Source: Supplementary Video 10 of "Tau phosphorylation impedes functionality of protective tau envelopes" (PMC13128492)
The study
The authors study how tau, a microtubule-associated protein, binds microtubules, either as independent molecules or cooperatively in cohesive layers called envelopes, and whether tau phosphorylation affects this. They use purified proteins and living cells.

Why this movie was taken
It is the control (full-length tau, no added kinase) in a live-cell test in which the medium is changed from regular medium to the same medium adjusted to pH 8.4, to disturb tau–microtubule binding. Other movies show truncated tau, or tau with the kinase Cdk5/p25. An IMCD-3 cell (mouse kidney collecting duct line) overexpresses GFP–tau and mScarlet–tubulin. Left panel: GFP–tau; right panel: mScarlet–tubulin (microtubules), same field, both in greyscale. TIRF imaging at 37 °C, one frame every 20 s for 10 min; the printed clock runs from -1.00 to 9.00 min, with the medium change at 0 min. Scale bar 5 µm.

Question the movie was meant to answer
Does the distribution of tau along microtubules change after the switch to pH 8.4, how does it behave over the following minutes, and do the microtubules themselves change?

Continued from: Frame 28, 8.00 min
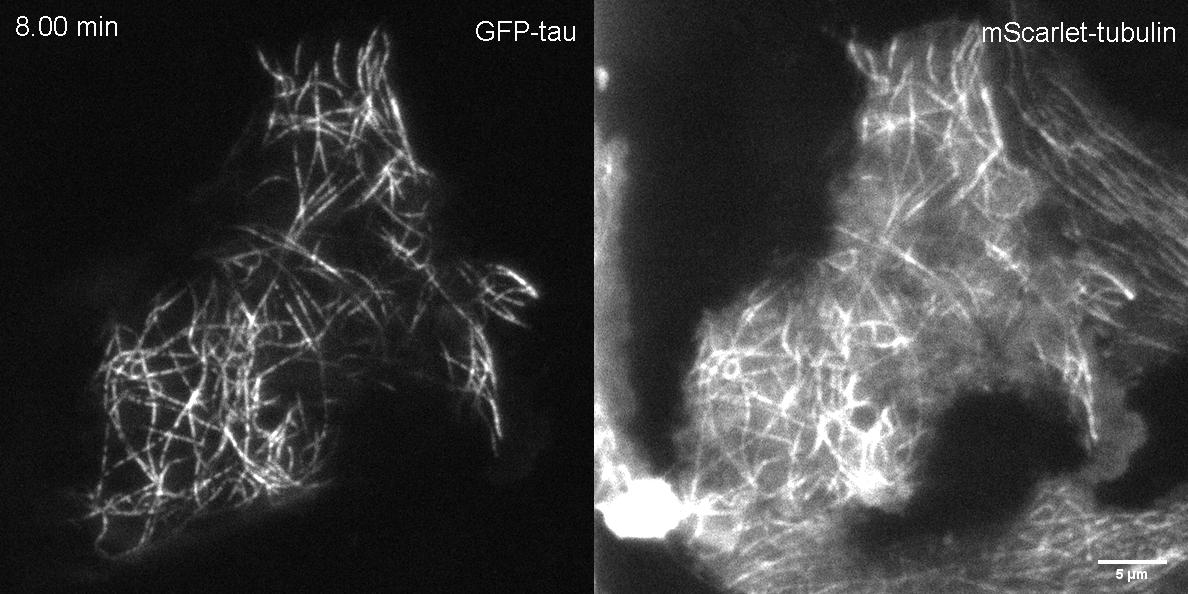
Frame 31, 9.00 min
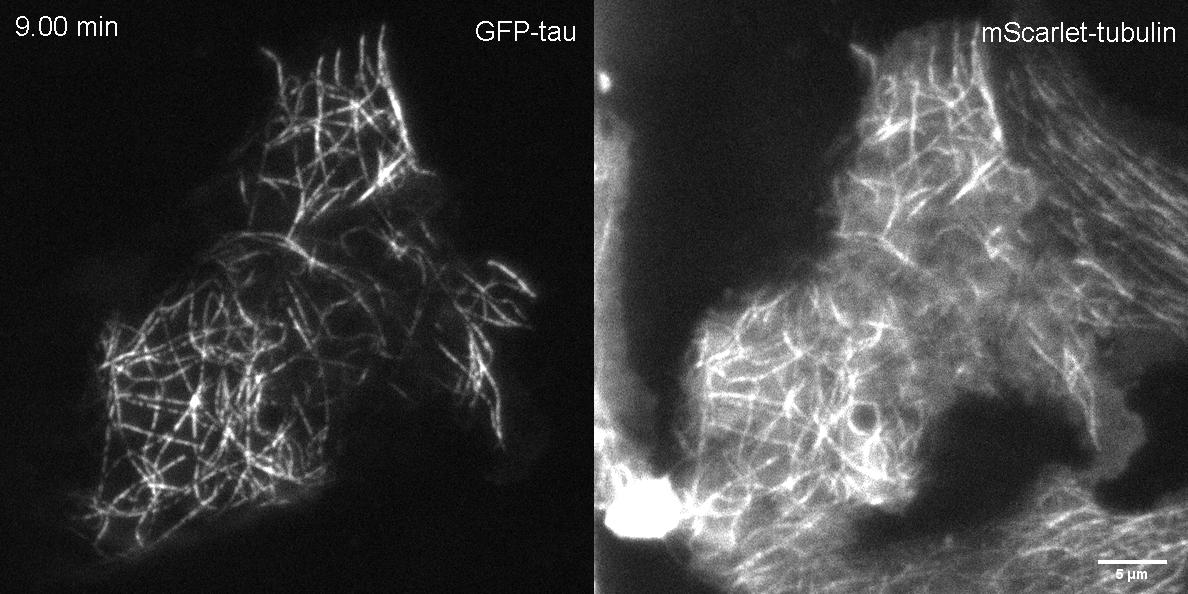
Microtubules keep remodelling under a largely complete tau coat, so at nine minutes in pH 8.4 medium the restored binding still holds. At the left base of the extension, where tubulin was mostly haze at 8.00 min, filaments carrying tau now line the margin; they may have grown, slid in or settled into the TIRF layer. At the right margin, the upper strand straightens above a thick, tau-rich bundle. The bright mid-body strand is reduced to a short, bent segment in tubulin, but tau still traces fine arcs beyond it, so lost tubulin contrast need not mean lost polymer.

The closed curve in the lower body opens, but a ring about 2 µm wide stays put around a dark centre, so it could outline an organelle excluding tubulin rather than a motor-curled microtubule.

Overall, tau left quickly, surviving in patches, then rebound within minutes, while the microtubule network persisted. Envelopes with pH recovery would explain this, though neither was measured directly.

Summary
In this kidney cell, tau binds along microtubules and exchanges with a cytosolic pool, so its coverage follows its affinity. Before the switch (-1.00 to 0 min), tau coats about 80% of resolved microtubule length and little lies between filaments. By 0.33 min in pH 8.4 medium, most tau has left the lattice for the cytosol: coverage falls to about 33%, in dots, dashes and a few longer stretches, and tau haze more than doubles. These sparse patches last through 0.67 min. Refilling begins on a few strands at 1.00 min and is still segmented at 1.33 min. By 2.67 min tau has re-covered most of the array (about 67%) and haze is back near its starting level; by 4.00 min coverage is nearly continuous, though uneven. It settles slightly below its start (about 73–75%) and holds to 9.00 min while microtubules slide, bend and appear or disappear from the TIRF layer, probably through motors and polymer turnover. Higher cytosolic pH probably weakened binding, neighbour contacts probably held the patches, and pH recovery probably let tau rebind.

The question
Yes: tau's distribution changes from continuous to patchy within 20 s (0 versus 0.33 min), then recovers over about 2.7–4 min and stays restored (5.33, 7.33 and 9.00 min). The movie answers this clearly for one cell. It answers the microtubule part only partly. The network persists and keeps remodelling, and tubulin runs through many tau gaps, so wholesale microtubule loss did not cause the patches. Yet tubulin filament contrast falls by about a third at 0.33 min and 40% by 1.00 min, more than in neighbouring cells, and stays about 20% below its start while neighbours become clearer. Shifting focus contributes, but some lasting depolymerisation is possible. Patchy retention fits cooperative envelopes. The companion movie of truncated tau supports this: there, tau leaves within the same 20 s without clear patches, spreads as an even haze and marks filaments again only from about 3–4 min, so patches are not an inevitable result of the medium change. One cell per condition, with unmatched expression, cannot prove cooperativity, and tau exchange and pH are not measured. With no medium-change control at unchanged pH, a contribution from the exchange itself remains possible.

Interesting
First, tau rebinds while pH 8.4 medium remains. The cell may restore its pH, for example through exchangers such as AE2, which export bicarbonate when cellular pH is high (PMC10066210), or tau or tubulin may adapt. I am sure of the rebinding, moderately confident in pH recovery. A cytosolic pH sensor imaged with tau, with acid–base transporters inhibited or pH clamped, would test this.

Second, recovery differs by region: at 1.33 min tau-marked filament area in the extension is back to its starting level, while the lower body has regained little more than half, in short dashes. Local microtubule age, tubulin modifications, lattice curvature or pH could set this. Tubulin contrast is also weaker in the lower body then, so focus or polymer loss could contribute. Faster imaging with modification-specific staining afterwards, across many cells, would help; tracking edges would show whether surviving patches seed regrowth.

Third, microtubules keep bending and rearranging under dense tau, so tau does not freeze the array. In other work tau strongly inhibits kinesin-1 and kinesin-3, whereas kinesin-2 and dynein pass tau-decorated lattice better (PMC13619133), so those motors, or motors on sparser stretches, may drive it. I am confident of the movement, unsure of its cause. Inhibiting dynein or individual kinesins while tracking marked lattice would separate sliding from growth.

